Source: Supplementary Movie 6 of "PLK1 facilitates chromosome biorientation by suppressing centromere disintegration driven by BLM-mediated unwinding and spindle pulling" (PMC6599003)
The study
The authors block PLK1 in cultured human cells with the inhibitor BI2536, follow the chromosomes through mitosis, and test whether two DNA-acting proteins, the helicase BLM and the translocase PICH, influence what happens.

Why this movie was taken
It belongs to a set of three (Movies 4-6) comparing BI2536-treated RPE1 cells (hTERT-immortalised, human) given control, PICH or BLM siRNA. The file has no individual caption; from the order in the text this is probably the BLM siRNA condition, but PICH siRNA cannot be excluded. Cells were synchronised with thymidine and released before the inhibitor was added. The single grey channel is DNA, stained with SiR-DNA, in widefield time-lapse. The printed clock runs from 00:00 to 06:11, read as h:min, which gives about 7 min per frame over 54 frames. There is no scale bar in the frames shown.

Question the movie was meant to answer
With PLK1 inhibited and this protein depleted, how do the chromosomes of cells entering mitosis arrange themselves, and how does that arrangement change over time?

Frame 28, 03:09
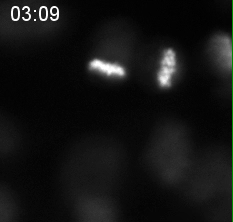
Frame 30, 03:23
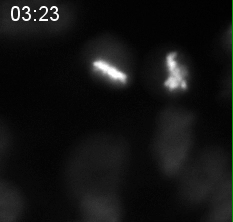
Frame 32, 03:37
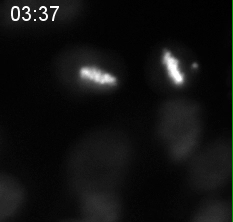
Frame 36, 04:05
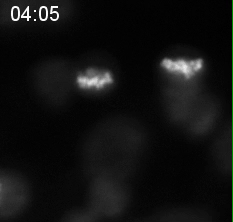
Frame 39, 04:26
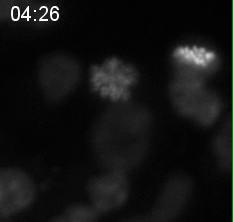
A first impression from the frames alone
Recurring forked, Y-like and T-like plates: possible transient third spindle pole. Seen: the bar opens into two strands joined at one end (03:16) and becomes narrow at one end with two legs at the other (03:23). It is a tight bar by 03:30. At 04:05 it has a triangular wedge on one face, and at 04:19 half of it opens around a gap; it is a straight bar again at 04:40. A flat tilted disc widens roughly evenly, so it explains one-ended forks and wedges poorly. The earlier notes favoured a bent ring. Known: three-armed plates are typical of tripolar spindles, and PLK1 supports pericentriolar maturation. Inference: a pole may split briefly and then re-cluster, which would reshape the plate without lasting scattering. A bent plate or local slippage remains at least as likely from DNA alone.

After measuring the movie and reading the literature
Chromosome plate briefly forks, then heals
With PLK1 blocked, one human cell's chromosome plate twice became lopsided and then a straight bar again; a bent, tumbling plate that briefly lost a chromosome would explain this, but spindle poles were not imaged, so a brief third pole remains untested.

What cannot be tested comes first: these are single-plane DNA images of cells with PLK1 blocked. Neither pole number nor plate bending can be read directly, so the cause of the forked plate is inferred.

The shape change is seen, in one of three cells measured. At frame 30 one end of the plate is 1.69 times as wide as the other; it is a tight bar at 31-34, a wedge at 35-37, and straight at 41. A threefold shape index reaches 0.37 and 0.30, against 0.03-0.13 in seven other frames of this cell and at most 0.16 in two neighbours. The main values hold over four thresholds. The second episode is weaker: similar skew occurred at frames 24-25, and end ratios near 1.4 occur even in tight bars.

The likeliest cause, at about 60%, is a bent, tumbling plate that briefly loses a chromosome. Plates turned between bar and disc in all three cells, and this one looked like an oblique ring shortly before forking. One leg of the fork is followed by a detached spot at frames 31-33, gone at 34, presumably the same chromosome slipping off and returning.

Several results count against this. In a toy model a bent disc reaches the frame 30 end ratio in only 5.5-8.5% of draws. This beats a flat disc (at most 2.5%) but not a tripolar plate seen obliquely (16-35%). Masking the leg leaves the threefold index at 0.34, so one chromosome is not the whole fork. Neighbour A, which opens into two strands before showing a rosette, then disperses, so it may show collapse instead of rotation.

A third pole still seems less likely, about 10%. Seen down its axis a full three-armed plate would be much more trilobed (0.83), and bars at frames 29 and 31 leave about 14 minutes for a pole to split and re-cluster. Group slippage with two intact poles, about 20%, fits nearly as well as bending.

No other movie viewed shows a healing fork (0 of 4). In Movie 5 one of three cells forks but then disperses, which favours loss of alignment without proving it.

Fig. 8c, which shows this experiment, has no fork. The paper attributes late misalignment to weakened kinetochore-microtubule attachment and shows at most two poles in related cells without siRNA. The nearest opened paper, PMC3149067, reports chromosome loss, spindle rotation and later extra poles in prolonged metaphase. What is left as new is the healing, in a single cell.

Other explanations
A) Slippage of a group of chromosomes with two intact poles, no bend needed: about 20%. For: detached spot, residual fork after masking, Movie 5 fork leading to dispersal; the paper proposes kinetochore-microtubule destabilisation for late misalignment in PICH/BLM-depleted cells. Against: it heals within one frame. Not separable from the best explanation by DNA alone.
B) Transient third pole that re-clusters: about 10%. For: threefold index rises twice; simulated tripolar plates seen obliquely (60-90 degrees) reach the frame 30 end ratio in 16-35% of draws, MORE often than a bent disc, and overlap its m3; extra poles occur in long-arrested cells (PMC3149067). Against: a full tripolar plate seen down its axis has median m3 0.83, m2 0.13, solidity 0.66, while the cell has 0.37, 0.60, 0.84 and is still a bar; bars at 29 and 31 would need splitting and re-clustering within about 14 min.
C) Flat rigid disc tilting only: about 4%. For: explains most widening. Against: frame 30 end ratio (<=2.5%); the first reader was right here. A flat disc at 45 degrees does reach m3 0.39 at its 95th percentile, but then m2 is <=0.43, not 0.60.
D) Overlap with other nuclei or unexplained: about 6%; a dim blurred nucleus lies under the plate at 36-39 and may add to that wedge; none lies behind frame 30.

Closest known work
NEAREST, opened: PMC3149067. Prolonged metaphase makes a few chromosomes leave the plate, more scatter, the spindle rotates, and extra poles appear 60-344 min after first scattering. Same: long arrest, chromosome loss, rotation. Differs: no PLK1 inhibition, scattering persists, poles imaged. Left as new: only a fork that heals, in one cell.
PMC7803464, opened: weaker PLK1-astrin association shortens plate maintenance, scored as first chromosome loss. Differs: HeLa, astrin mutants, MG132.
PMC6599003 (source), opened: collapse and 'polo' misalignment, no healing fork found.
Abstracts only: PMC10541884 (premature centriole disengagement, transient multipolar spindles), PMC4583256 (pericentriolar material and centriole association), PMC2719800 (multipolar pole coalescence).

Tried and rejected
First simulation too sparse, replaced by a denser one, still with thinner bars, so used for direction only; no joint fit of all shape measures was made. The spot's DNA content could not be measured because segmentation merged it with the plate; chromosome, chromatid or fragment is unknown. Cell B values at frames 16-19 and 21-22 include or may include neighbouring DNA (end ratio 2.00 at 19, for example) and were not used as fork evidence. Saturation and repeated frames do not explain the fork.

